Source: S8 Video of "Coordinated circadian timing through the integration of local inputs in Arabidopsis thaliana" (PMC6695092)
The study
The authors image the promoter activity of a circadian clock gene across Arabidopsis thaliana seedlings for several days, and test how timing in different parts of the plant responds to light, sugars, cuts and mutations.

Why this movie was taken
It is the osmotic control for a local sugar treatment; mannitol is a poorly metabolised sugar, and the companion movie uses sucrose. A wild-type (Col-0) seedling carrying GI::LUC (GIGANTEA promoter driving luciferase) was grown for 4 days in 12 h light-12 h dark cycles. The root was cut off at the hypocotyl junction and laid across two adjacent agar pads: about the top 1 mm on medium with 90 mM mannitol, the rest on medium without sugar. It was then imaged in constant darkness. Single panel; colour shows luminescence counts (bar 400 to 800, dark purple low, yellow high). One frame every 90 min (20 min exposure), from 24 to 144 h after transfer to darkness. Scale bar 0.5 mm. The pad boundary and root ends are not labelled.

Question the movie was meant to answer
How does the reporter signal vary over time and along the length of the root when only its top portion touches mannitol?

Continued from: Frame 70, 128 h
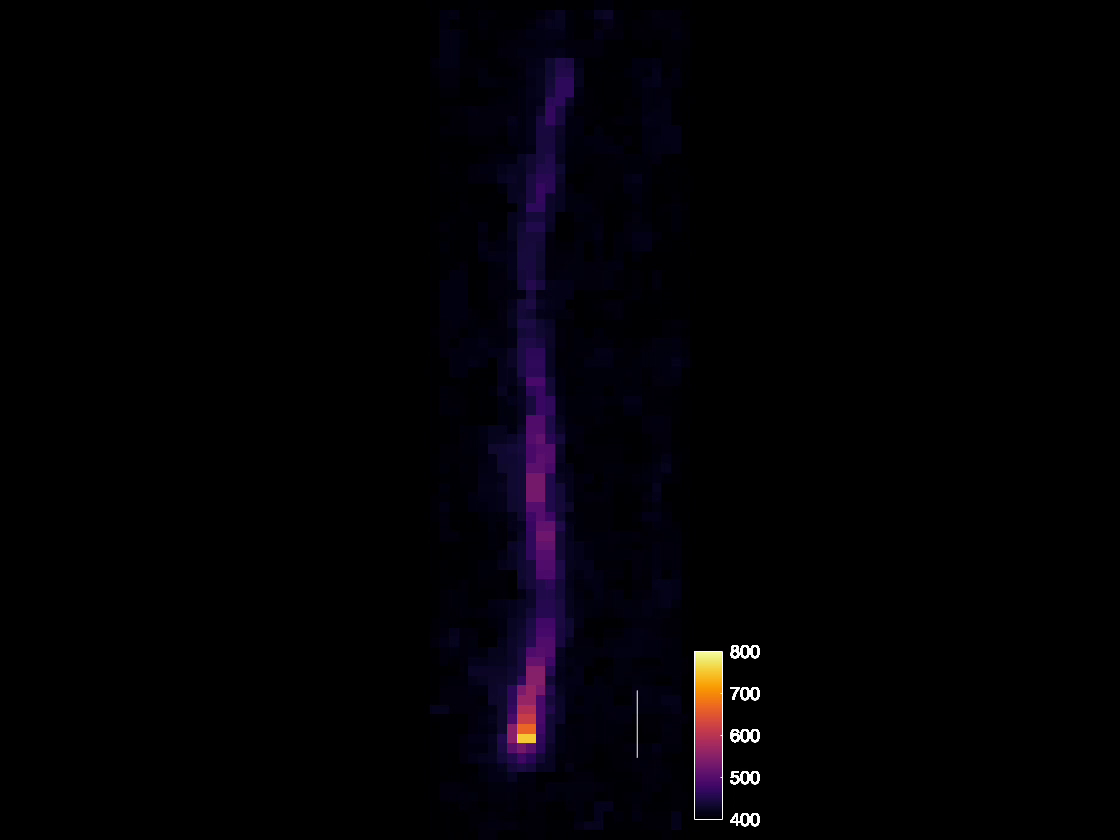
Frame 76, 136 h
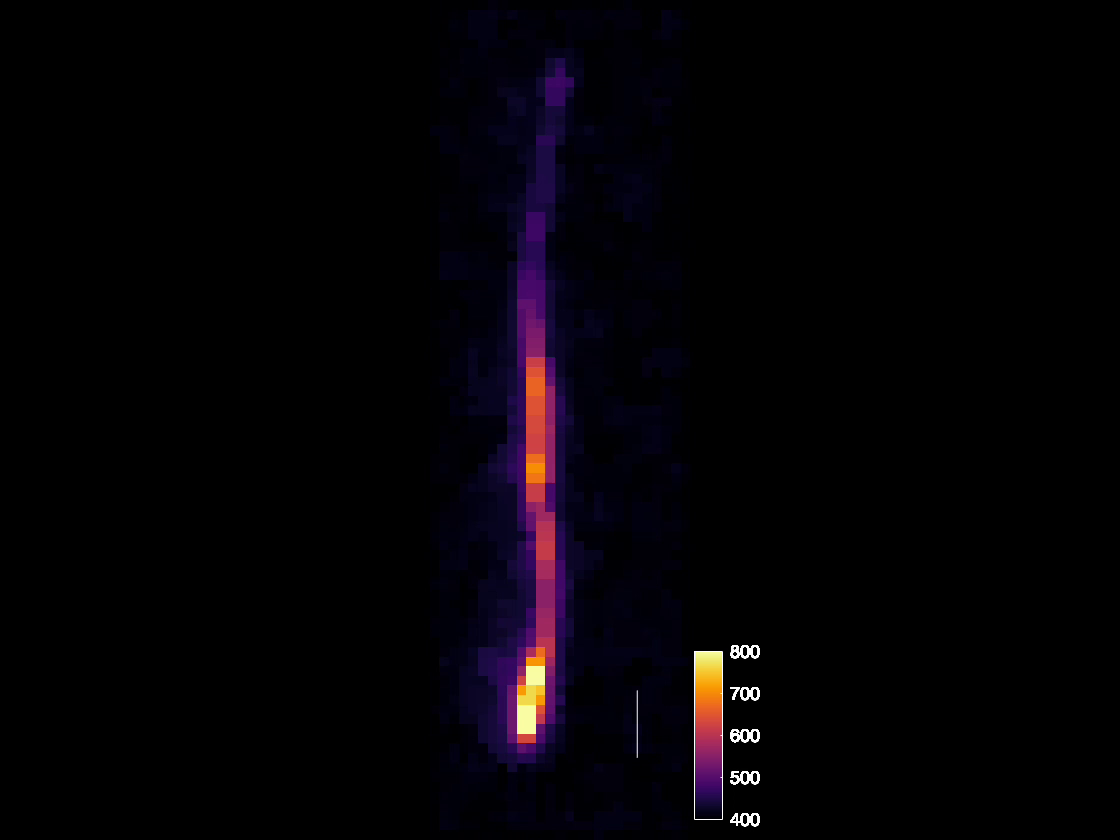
Root cells shootward of the tip now join the fifth GIGANTEA rise, so most of the excised root still cycles after more than five days without light. The outermost tip cells reach their maximum at about 129-131 h and the very end is already fading by 132-134 h, as cells just behind them accelerate, with a second saturated spot by 136 h. The crest is thus moving shootward through the last half millimetre, presumably as promoter release follows the graded phase within the tip.

The middle root stays near its low, about 500-530 counts, until 132 h, then climbs to 620-700. Its shootward part brightens first, reaching about 570-590 by 134 h, while the stretch behind the tip is still near 510. A single wave relayed from the tip does not explain this part; beyond the tip zone, locally phased clocks with unequal amplitudes fit better, perhaps with coupling between neighbours.

The middle patch was saturated at 110 h, so further damping or a later phase is likely. Untreated cells 1.5-2 mm from the cut end have turned up to about 500-520, whereas those at 1-1.4 mm and the presumed mannitol millimetre remain near 440-460. The front between rising and resting cells therefore lies within untreated root, not at the expected pad boundary.

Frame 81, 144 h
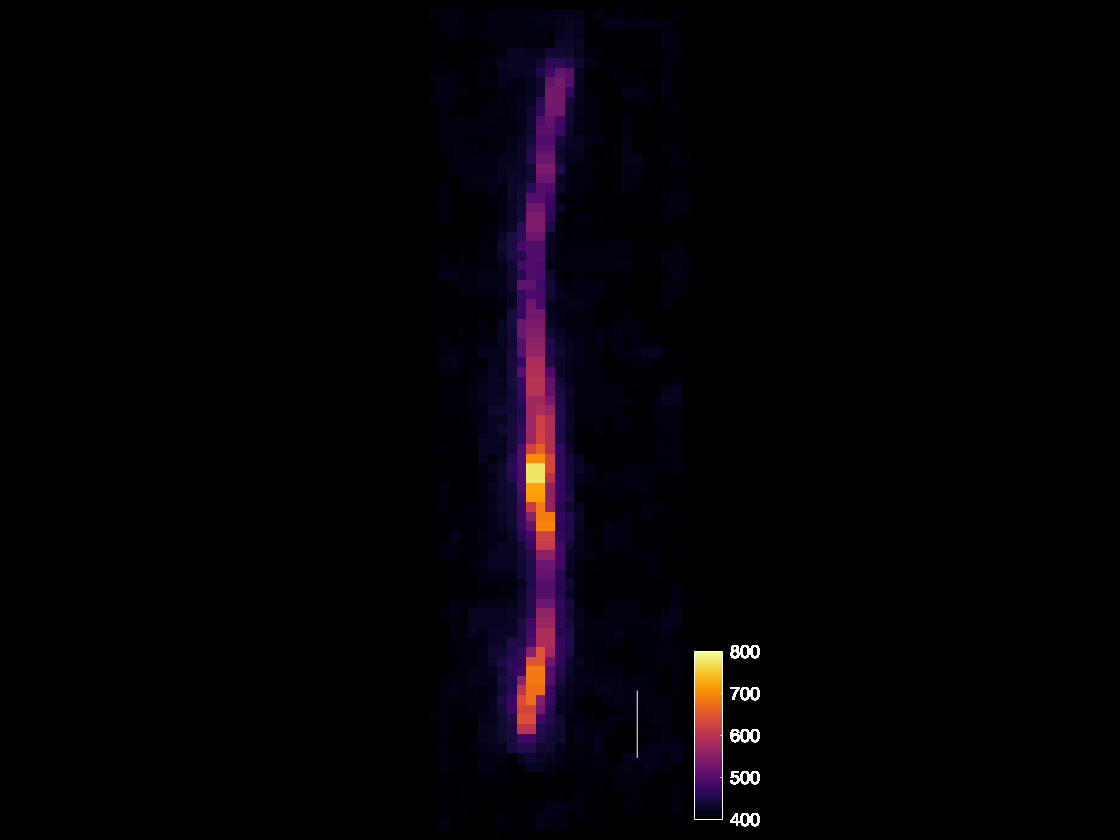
Most root cells pass their fifth GIGANTEA crest, so the excised root's clocks still cycle after six days of darkness. The crest completes its passage through the tip: the very end has faded to about 470 counts, while cells 0.2-0.4 mm behind it stay saturated to 140 h and then fall to about 630-690, probably as evening repressors close the promoter again. The stretch behind fades from about 620 to 510-540, having crested at about 139 h.

The middle patch saturates by 140 h, stays there to 142 h, and still holds about 770, its fourth late, strong repeat. It is narrower and saturated more briefly than last cycle, so damping as well as later timing explains its dimness at 136 h. Cells shootward of it peak slightly earlier, around 138-141 h, so the tip-to-shoot order is not a perfectly smooth wave.

The presumed mannitol millimetre turns up by 140 h and has only flattened near 510-520 by 144 h, below last cycle's 600, whereas the adjoining untreated millimetre crests at about 141-143 h. That end now trails the tip by at least 9 h. It also trails the adjoining millimetre by about 2 h, but that millimetre trails the next by a similar amount. In this one root, mannitol neither stops the rhythm nor adds a visible phase step; whether sucrose does needs the companion movie.

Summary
Cells of this excised root each run a repressor-based clock. GIGANTEA is induced as CCA1/LHY repression lifts, then shut down, probably by evening repressors, and its promoter drives the luciferase we see. Without shoot or light, rhythms persisted for six days.

The cells did not keep one pace. The first crest was nearly synchronous (33-35 h). The tip then crested at about 57, 82-83, 107 and 130-135 h, roughly 25 h apart, whereas the cut end crested at about 60, 87 and 115 h, at intervals lengthening to 27-28 h. The tip lead therefore grew from 1-2 h to about 2.5, 4, 8 and at least 9 h, as a shootward wave, steepest within the last 0.7 mm. In other work the root tip runs faster, and period differences plus local coupling generate waves up the root (PMC5988422). The order is not perfectly smooth: a middle patch ran about 1 h late, and some cells shootward of it turned before it. Coupling itself is not shown here.

Shootward crests weakened, from saturation at 60 h to about 500-540 counts in the last cycle. Falling reporter output or drifting synchrony could contribute.

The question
The presumed mannitol millimetre kept oscillating, with four crests and a fifth rise flattening at the end, dimmer than tip and middle root. For three cycles it ran within about half an hour of the adjoining untreated millimetre. It then lagged by about 1 and 2 h, but that millimetre lagged the next by similar amounts, so phase is graded along the root without a step at the boundary. Mannitol therefore neither stopped the rhythm nor visibly reset it.

The companion sucrose root differs: the end of its sucrose-touched top crested at about 38, 62, 86, 110 and 134 h, close to 24 h apart, and by the last two cycles led cells 1-2 mm away by about 4-5 h. Here the mannitol end lags instead. Sucrose shortening the free-running period is known, though reporter-dependent (PMC6563356).

Limits are one root per treatment, an unlabelled boundary and ends, saturated peaks and no mannitol-free excised root. Dimness at the mannitol end cannot be assigned to mannitol, and osmotic effects on period of a couple of hours cannot be excluded.

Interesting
1. The middle patch stayed bright late in every fall from 70 h, including 144 h. Its crests and troughs came about 1-1.5 h after those of its neighbours, so it combines strong expression with a slightly later phase. It may be a lateral root primordium, where clocks are known to be rephased (PMC4506504). The pattern is fairly certain; the identity is a guess. Unsaturated imaging with a DR5 auxin reporter, then clearing the root, would test it.

2. The root shows no elongation between 24 and 144 h. An intact seedling in darkness extended its root only about 1 mm in the same time, but the excised root with sucrose at its top grew about 5 mm. Carbon shortage, rather than loss of the shoot as such, therefore probably arrested growth while the tip's clocks continued; carbohydrate starvation in darkness is known to block the root meristem cell cycle (PMC10480265). I am moderately sure, with one root each and luminescence as a proxy for length. Sucrose moved to mannitol roots midway, with a cell-division reporter, would test it.

3. Troughs sank as crests weakened: in the mannitol millimetre from about 510 to 485, 465 and 440 counts, with the adjoining millimetre the same. In single-cell work, damping came mainly from desynchronisation (PMC5988422), but that alone should raise troughs, so carbon or luciferin depletion probably contributes. I am moderately sure. A constitutive luciferase root, luciferin resupply and single-cell clock imaging would separate reporter decline from desynchrony.

